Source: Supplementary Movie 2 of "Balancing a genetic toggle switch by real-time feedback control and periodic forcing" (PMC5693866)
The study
The authors put a synthetic toggle switch in E. coli, two genes (lacI and tetR) that repress each other, giving two stable states. They test whether changing two inducers over time can steer cells relative to the unstable point between these states.

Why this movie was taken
It tests a simple on/off (bang-bang) controller. Red (mKate2) reports LacI, green (mEGFP) reports TetR. aTc relieves repression by TetR, IPTG relieves repression by LacI. The computer reads one cell (arrow): aTc is on (50 ng/ml) when its red is below target, otherwise off; IPTG is on (0.5 mM) when its green is below target, otherwise off. All cells get the same medium. Left: merged fluorescence of cells in parallel dead-end microfluidic chambers opening onto a flow channel, with clock and bars for IPTG, aTc and LB. Upper right: green against red level; star, controlled cell; circles, other cells; dashed lines and grey point, targets. Lower right: inducers over the whole run. Clock 0 to about 13 h 55 min, roughly 5 min per frame. Scale bar 10 µm.

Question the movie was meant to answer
How do the red and green levels of the controlled cell, and of its neighbours, behave over time under this on/off control?

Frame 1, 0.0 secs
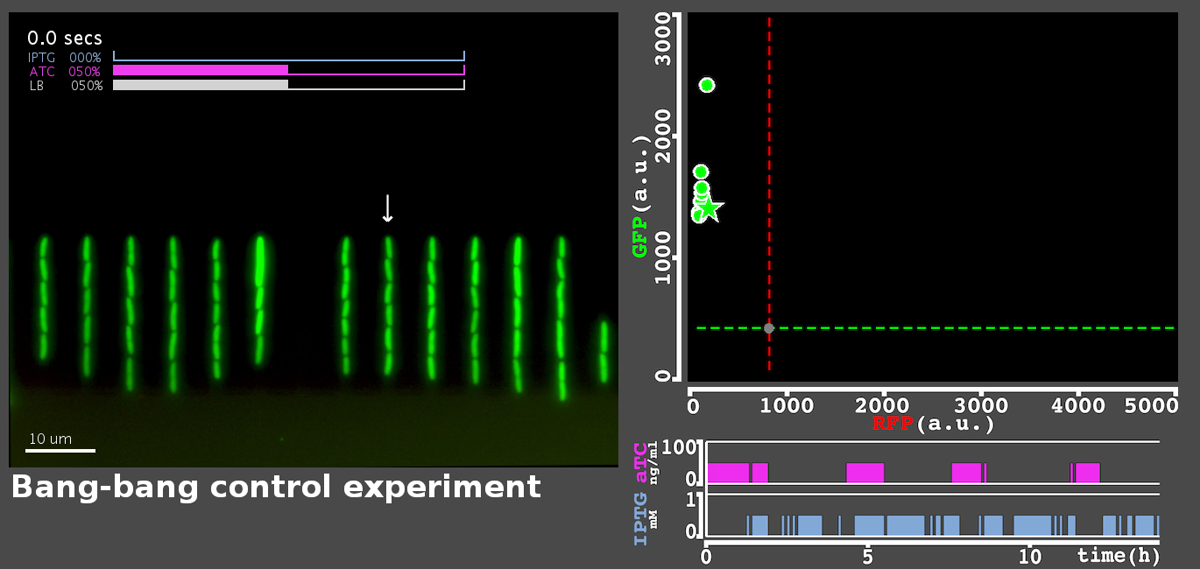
Each E. coli cell carries two genes whose products shut each other off: LacI represses tetR and TetR represses lacI. Whichever repressor dominates keeps its rival silent, so the circuit has two stable states separated by an unstable balance. aTc disarms TetR and frees lacI; IPTG disarms LacI and frees tetR. The cells grow in single file, fed by diffusion from the channel, and growth should push daughters out of the open end while the cell at the closed end stays. Growth also dilutes long-lived repressors and reporters, so levels should respond slowly. The experiment asks whether switching both inducers by one cell's readout can hold it between the two states, and whether neighbours in the same medium follow.

All the measured cells now sit in the TetR-dominant state: mEGFP is high and mKate2 nearly absent. The controlled cell reads about 1,400 mEGFP and 200 mKate2, against targets near 430 and 800. The neighbours are not identical; one reaches about 2,400, probably the bright cell at the closed end three chambers away. Another closed-end cell is longer and at least as bright, and may have delayed division. The controller therefore supplies aTc without IPTG, which should release lacI and let new LacI repress tetR, but no response is visible yet.

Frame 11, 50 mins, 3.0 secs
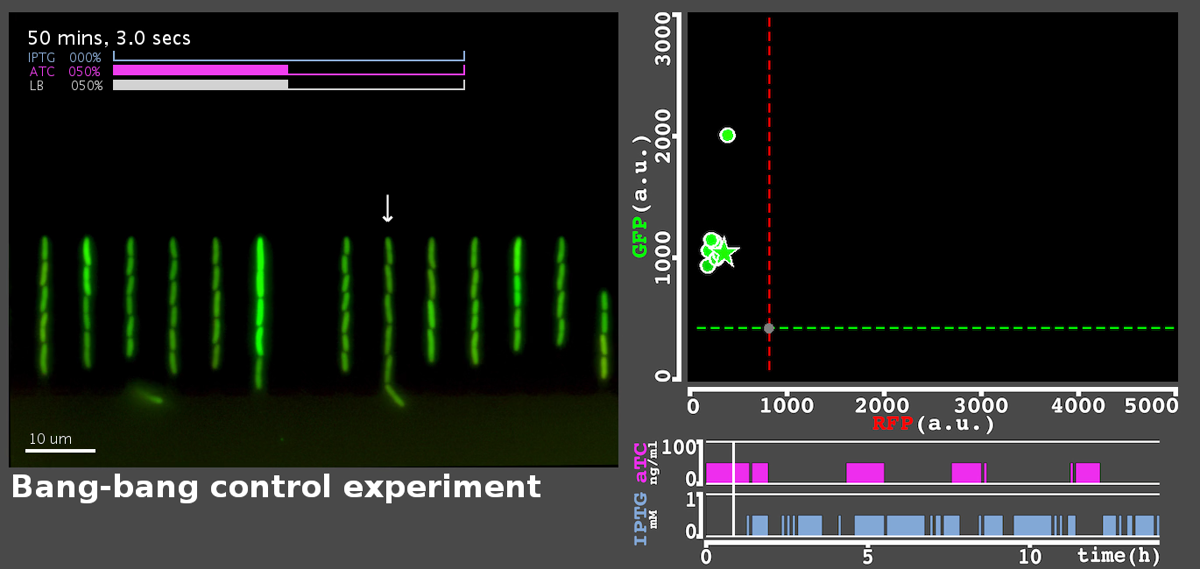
The cells have begun to leave the TetR-dominant state, but slowly and after a lag. Under continuous aTc, the controlled cell's mKate2 stays low for about half an hour, even sinking from about 190 to 70, then rises to about 350, showing that TetR is losing its hold on lacI. The lag probably combines inactivation of abundant TetR, LacI synthesis and mKate2 maturation.

The controlled cell's mEGFP drifts from about 1,400 to 1,050, beginning before mKate2 visibly climbs. LacI may already act before its reporter matures. The columns grow by about 9% every 5 min, pushing older cells into the channel, yet mEGFP falls only 2–4% in that time, so tetR must still be making most of what growth dilutes. Cells carrying both signals need not be expressing both genes strongly.

Most neighbours follow closely, as expected from shared medium. The brightest peaks near 2,600, then falls to about 2,000, yet gains mKate2 as readily, so its higher mEGFP has not kept lacI silent. The controlled cell is still below its mKate2 target and above its mEGFP target, so aTc alone stays on.

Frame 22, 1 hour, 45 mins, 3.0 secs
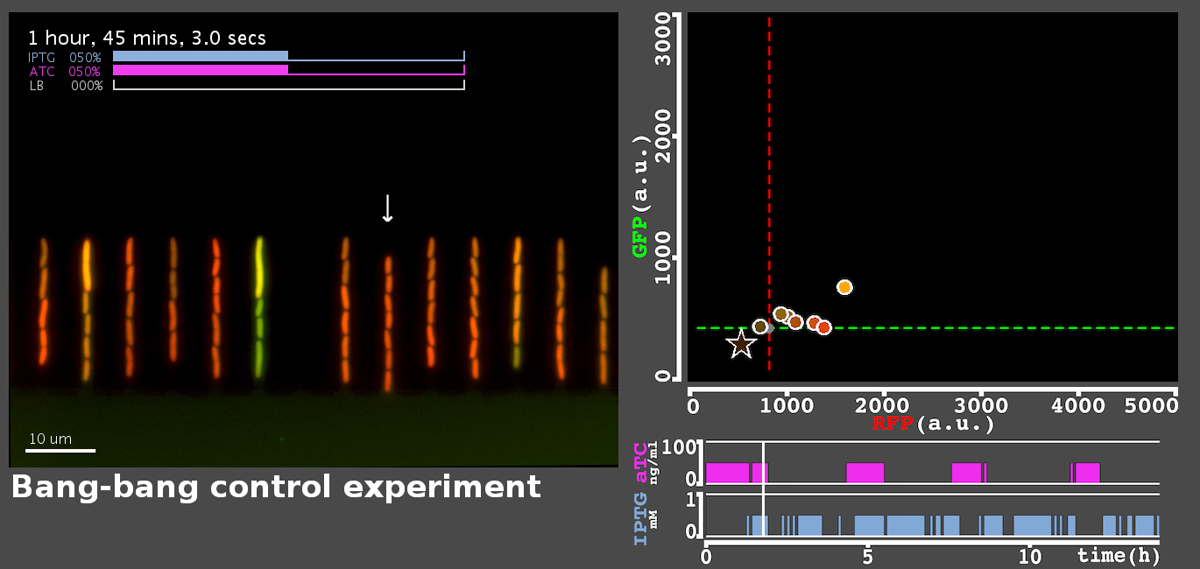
The circuit is now leaving the TetR-dominant state quickly. Neighbours' mEGFP roughly halves to about 430–550, losing some 7–8% every 5 min. Growth alone would remove about 9%, so LacI has probably shut tetR down almost completely. Their mKate2 climbs from about 200–300 to 700–1,400, and the brightest neighbour falls to about 760 mEGFP but reaches 1,600 mKate2.

The controlled cell's readout seems to diverge: its mEGFP falls to about 280, faster than dilution could carry it, and its mKate2 drops from about 480 to 310 before recovering to 530. The cells themselves do not: its column stays 15–20% brighter in mKate2 than most neighbouring columns throughout, and equal to them in mEGFP. From about 1 h 30 the column slides up to 3 µm from the closed end, so the readout was probably averaging empty chamber, with smoothing spreading the error to earlier times.

A brief aTc pause near 1 h 20, and IPTG from 1 h 15 while displayed mEGFP is about 590, also contradict the plotted values. Read as below both targets, the cell then receives both inducers. Going by its brightness, it has probably already passed its mKate2 target, as many neighbours have, so aTc is being prolonged by a false reading.

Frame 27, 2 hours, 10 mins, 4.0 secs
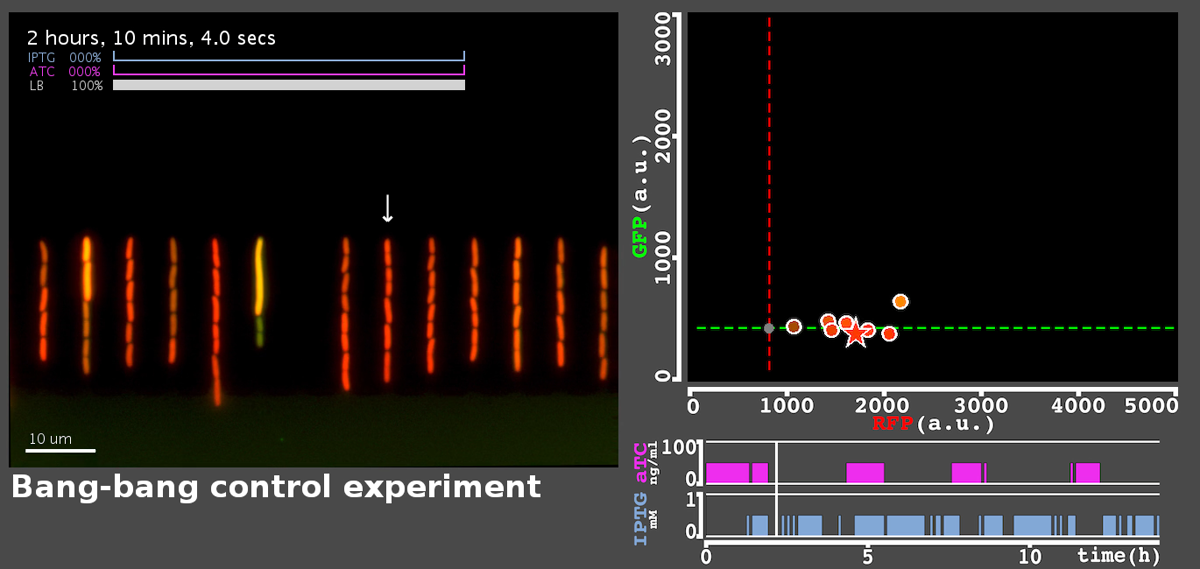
The circuit carries on into LacI dominance after both inducers are withdrawn at 1 h 55. The neighbours' mKate2 reaches about 1,100–2,200. With TetR depleted, lacI probably no longer needs aTc; maturation of mKate2 already made and residual aTc could add to the overshoot.

The controlled cell's reading climbs from about 530 to 1,700, twice its target, but part of this is the readout recovering as its column regains the closed end. Its cells hold a steady 15–20% lead in mKate2 over most neighbouring columns, so they never fell behind, and the rise of displayed mEGFP from 280 to 370 is probably recovery too. IPTG stays off although displayed mEGFP is below target, another mismatch with the stated rule.

The long mEGFP-rich cell elongates without dividing, by about 6% every 5 min against 9% in normal columns. It gains mKate2 until the display saturates, while its mEGFP hardly falls. Growth should dilute mEGFP, so this cell is probably expressing both genes and not completing a switch. The mEGFP-rich cells below it are pushed out.

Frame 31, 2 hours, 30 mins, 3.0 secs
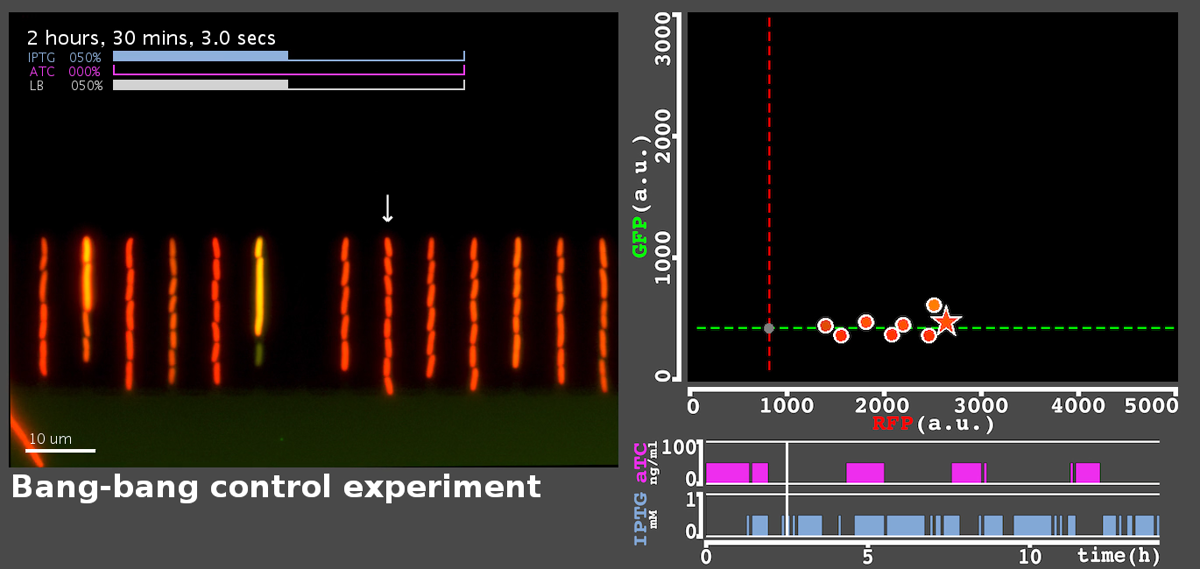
The circuit moves deeper into LacI dominance with no aTc supplied for over half an hour, which fits LacI now keeping TetR low by itself. The controlled cell's mKate2 climbs from about 1,700 to 2,600, over three times its target, but in shrinking steps. The neighbours also rise, to about 1,400–2,500. The controlled cell overtakes them all on the plot. Its cells were already among the brighter ones in mKate2, so a smoothed readout recovering from the earlier false low explains at least part of this.

IPTG comes on only at about 2 h 20 and 2 h 30, off in between. The controlled cell's mEGFP drifts from 380 to 490, mostly before the first pulse, and the neighbours' stays nearly flat, so these pulses have not visibly revived TetR. Both pulses come with displayed mEGFP above target, perhaps because the controller acts on values other than those plotted.

The long cell now divides very unevenly, leaving a short daughter at the closed end while the filament keeps elongating. Its tint swings from frame to frame with the display scaling, but it stays rich in both reporters.

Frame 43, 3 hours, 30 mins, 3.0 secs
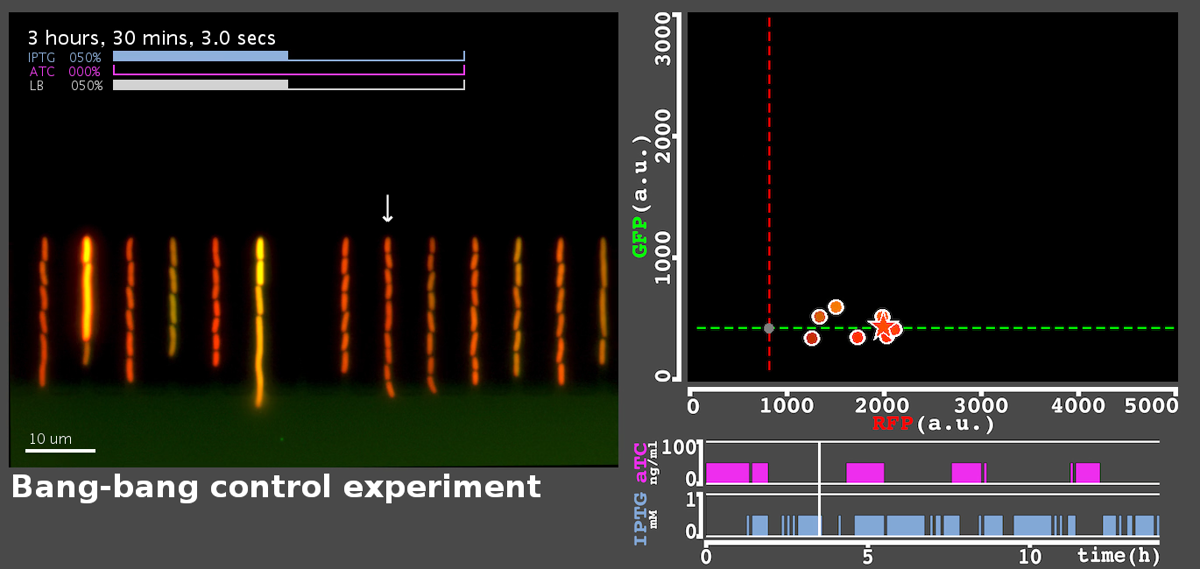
The circuit turns back from LacI dominance as sustained IPTG disarms LacI. The controlled cell's mKate2 creeps up to about 2,750, levels off by 2 h 50 and falls to 2,000, faster toward the end. IPTG is continuous from about 2 h 50, now matching mEGFP below target, and aTc stays off. Freed tetR is probably making TetR that silences lacI again, while growth dilutes the mKate2 already made.

The controlled cell's mEGFP dips from 490 to 390 near 3 h, then recovers only to about 440. A level that holds or rises in growing cells still implies renewed synthesis, so tetR is probably active before its reporter visibly climbs.

Neighbours turn back too, but unevenly. The one richest in mEGFP starts early and drops from about 2,500 to 1,500 mKate2 while regaining mEGFP to about 600, perhaps because it had more TetR left. Others barely gain mEGFP.

The filament displaces the cell below it and grows into the channel, while its short sister elongates at the closed end.

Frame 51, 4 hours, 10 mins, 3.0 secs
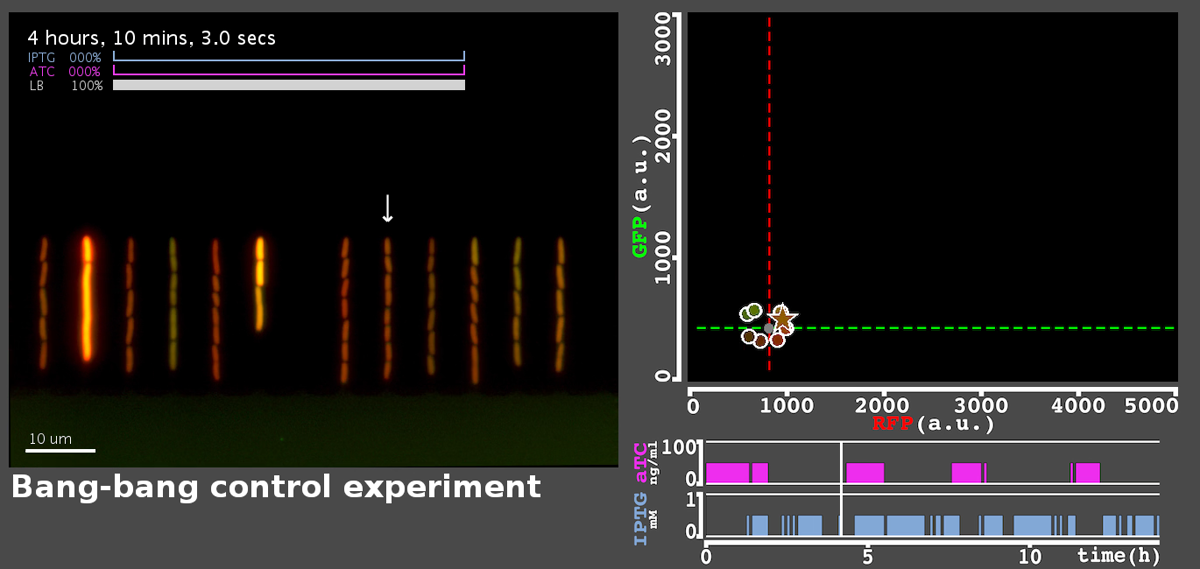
The circuit is now letting LacI drain away: the controlled cell's mKate2 falls from about 2,000 to 960, losing 6–9% every 5 min at first and nearly 10% by the end. That is a halving in about 37 min. The growing columns lengthen by about 9–10% every 5 min, doubling in about the same time, so dilution alone accounts for the loss and lacI is probably almost silent. The fall continues after sustained IPTG ends at 3 h 35, suggesting that rebuilt TetR, perhaps helped by residual IPTG, now holds lacI down.

The controlled cell's mEGFP rises slowly, from about 440 to 500, so tetR must be making slightly more than growth removes. Neighbours also roughly halve their mKate2, to about 600–1,000, but their mEGFP stays spread between about 310 and 570. The group is therefore passing close to the target with mKate2 still moving, not resting there. One IPTG pulse at 4 h 05 again contradicts the displayed mEGFP.

Growth continues to eject cells. Most of the filament leaves its chamber within one frame, but its inner end stays as a shorter cell below the closed-end pair. Another chamber empties completely, so closed-end cells are not always retained.

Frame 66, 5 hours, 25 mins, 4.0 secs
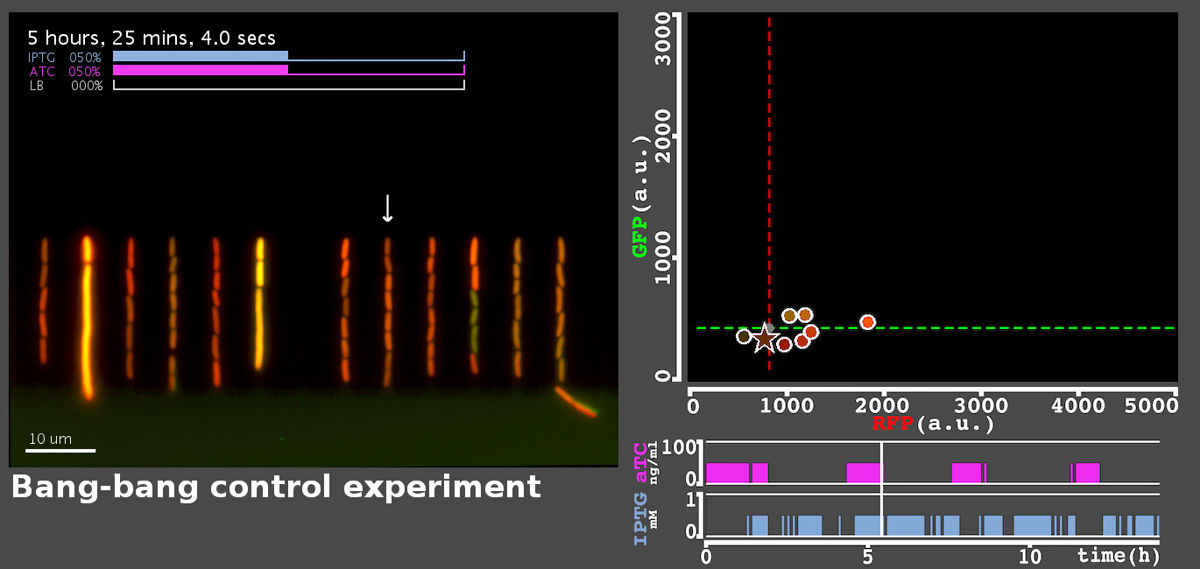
The circuit repeats its lag and turnaround. The controlled cell's mKate2 keeps falling about 10% every 5 min to 4 h 50 and bottoms near 400 at about 5 h, although aTc has been on since about 4 h 20. Dilution probably continues until aTc inactivates TetR and new mKate2 matures. Its mKate2 then climbs to about 770, just below target, so aTc stays on while LacI production is probably already accelerating.

IPTG joins by 4 h 35, disarming LacI too. The controlled cell's mEGFP slips from about 490 to 330, far less than growth dilution alone should remove, so tetR is probably still making some TetR, without gaining ground.

Neighbours bottom out together near 300–550 mKate2, then fan out to about 550–1,830, mostly past target. In one chamber, an mEGFP-rich cell sits among mKate2-rich ones, so cells sharing medium respond differently, probably because small repressor differences are amplified near balance. The tint swing around 4 h 35 is largely display scaling, since plotted mEGFP barely moves.

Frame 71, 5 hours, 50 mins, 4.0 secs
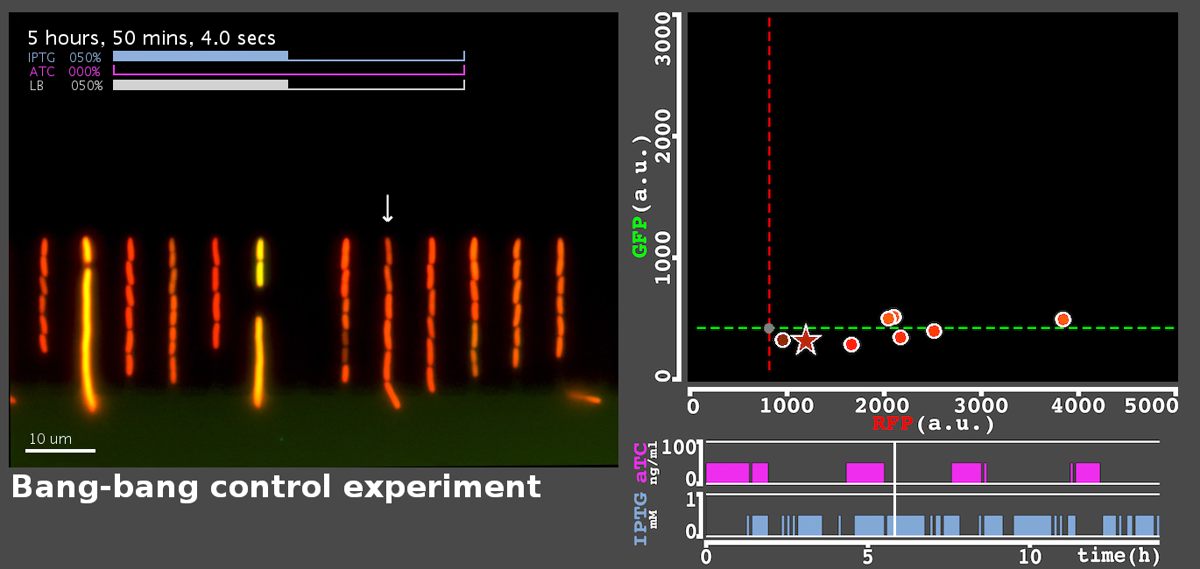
The circuit again overshoots into LacI dominance after aTc stops. The controlled cell passes its mKate2 target by 5 h 30, aTc goes off, yet mKate2 climbs from about 770 to 1,190, with shrinking steps by the end. Residual aTc and maturation of mKate2 already made probably carry it on.

IPTG, on except for a brief pause at 5 h 30, leaves the controlled cell's mEGFP almost flat at about 320–340. At the earlier dilution rate it would have fallen to near 215, so tetR probably still makes protein without gaining.

Neighbours share the stimulus but not the outcome: most reach about 1,700–2,500 mKate2, and the highest doubles to 3,840. Even the siblings in the controlled cell's chamber look brighter than it, so its readout cannot restrain them.

Two short mEGFP-rich cells beside a closed end barely elongate, while the filament below slides away toward the channel. Slow growth would dilute little, probably helping them keep old reporter.

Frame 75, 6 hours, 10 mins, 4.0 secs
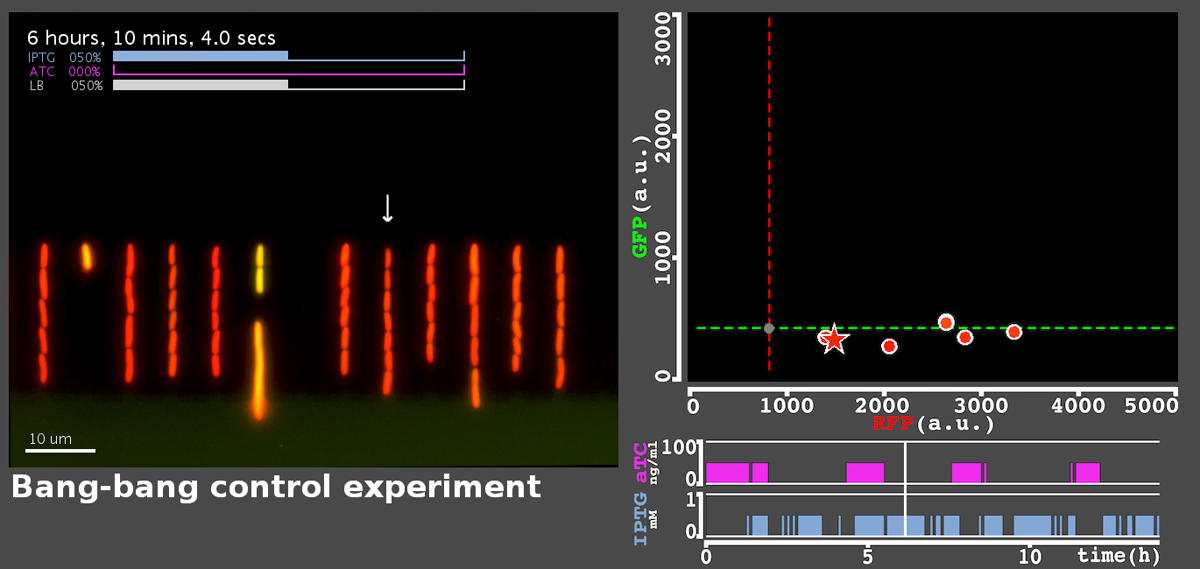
The circuit keeps building LacI after aTc has been off for about 40 min. The controlled cell's mKate2 climbs from about 1,190 to 1,490, nearly twice its target. At the earlier dilution rate, growth would have removed about a third, so lacI is probably still active; delayed mKate2 maturation alone now looks too weak to explain the overshoot.

Continuous IPTG keeps tetR going without a gain: the controlled cell's mEGFP stays near 330. Neighbours climb by about 25–45% with shrinking steps, so the rise is slowing but has not turned. The highest reaches about 4,950, then leaves the plot, probably passing the axis limit, although losing that cell is possible.

Normal columns keep growing and shedding cells, but the mEGFP-rich short cells and filaments show almost no elongation. They may be growth-arrested, so little dilution removes their reporter. One filament, its tip already in the channel, vanishes within one frame, probably carried off by flow rather than pushed by growth.

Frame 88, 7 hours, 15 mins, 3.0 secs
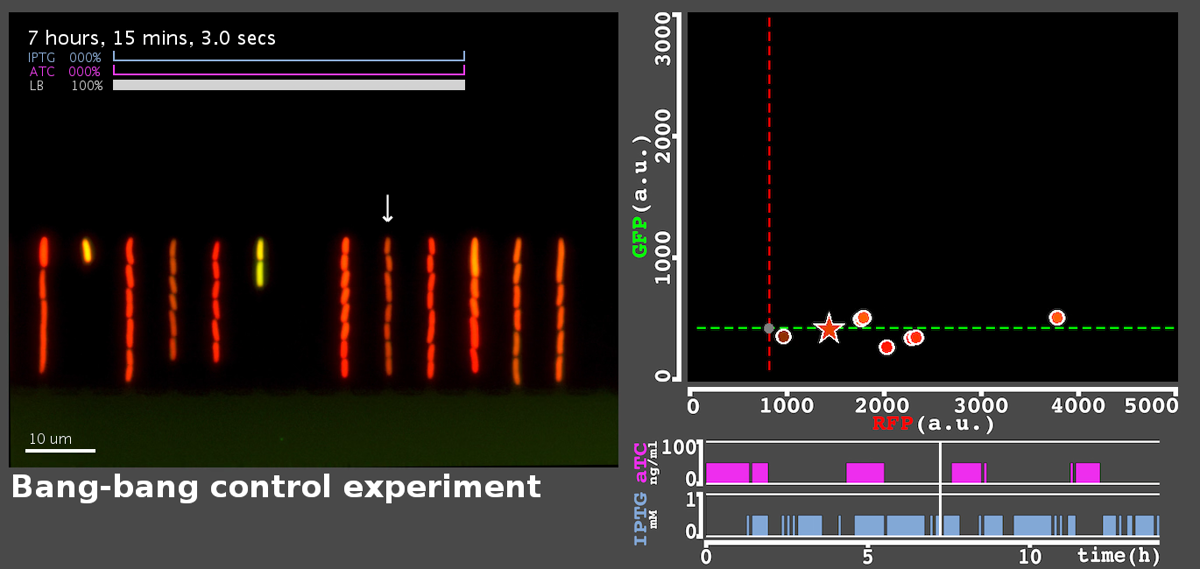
The circuit turns back from LacI dominance more than an hour after aTc was withdrawn. mKate2 peaks near 6 h 30 in most neighbours and near 6 h 55 in the controlled cell, at about 1,830, then falls to about 1,430. Residual aTc has probably been diluted enough for TetR to repress lacI again, while IPTG holds LacI back.

Once falling, most cells lose a similar fraction of mKate2, about 15% in the last 10 min. That suggests shared growth dilution with little new LacI, and it preserves their differences: they now span about 970–3,780. The highest neighbour re-enters the plot, so it had passed the axis limit and was not lost.

The controlled cell's mEGFP rises from 330 to about 420, close to target, so tetR synthesis exceeds dilution; IPTG becomes intermittent after about 6 h 45. Neighbours' mEGFP barely moves.

The controlled cell's column sheds a cell into the channel. The remaining mEGFP-rich filament, bent at its tip, disappears without clear elongation, probably swept away by flow.

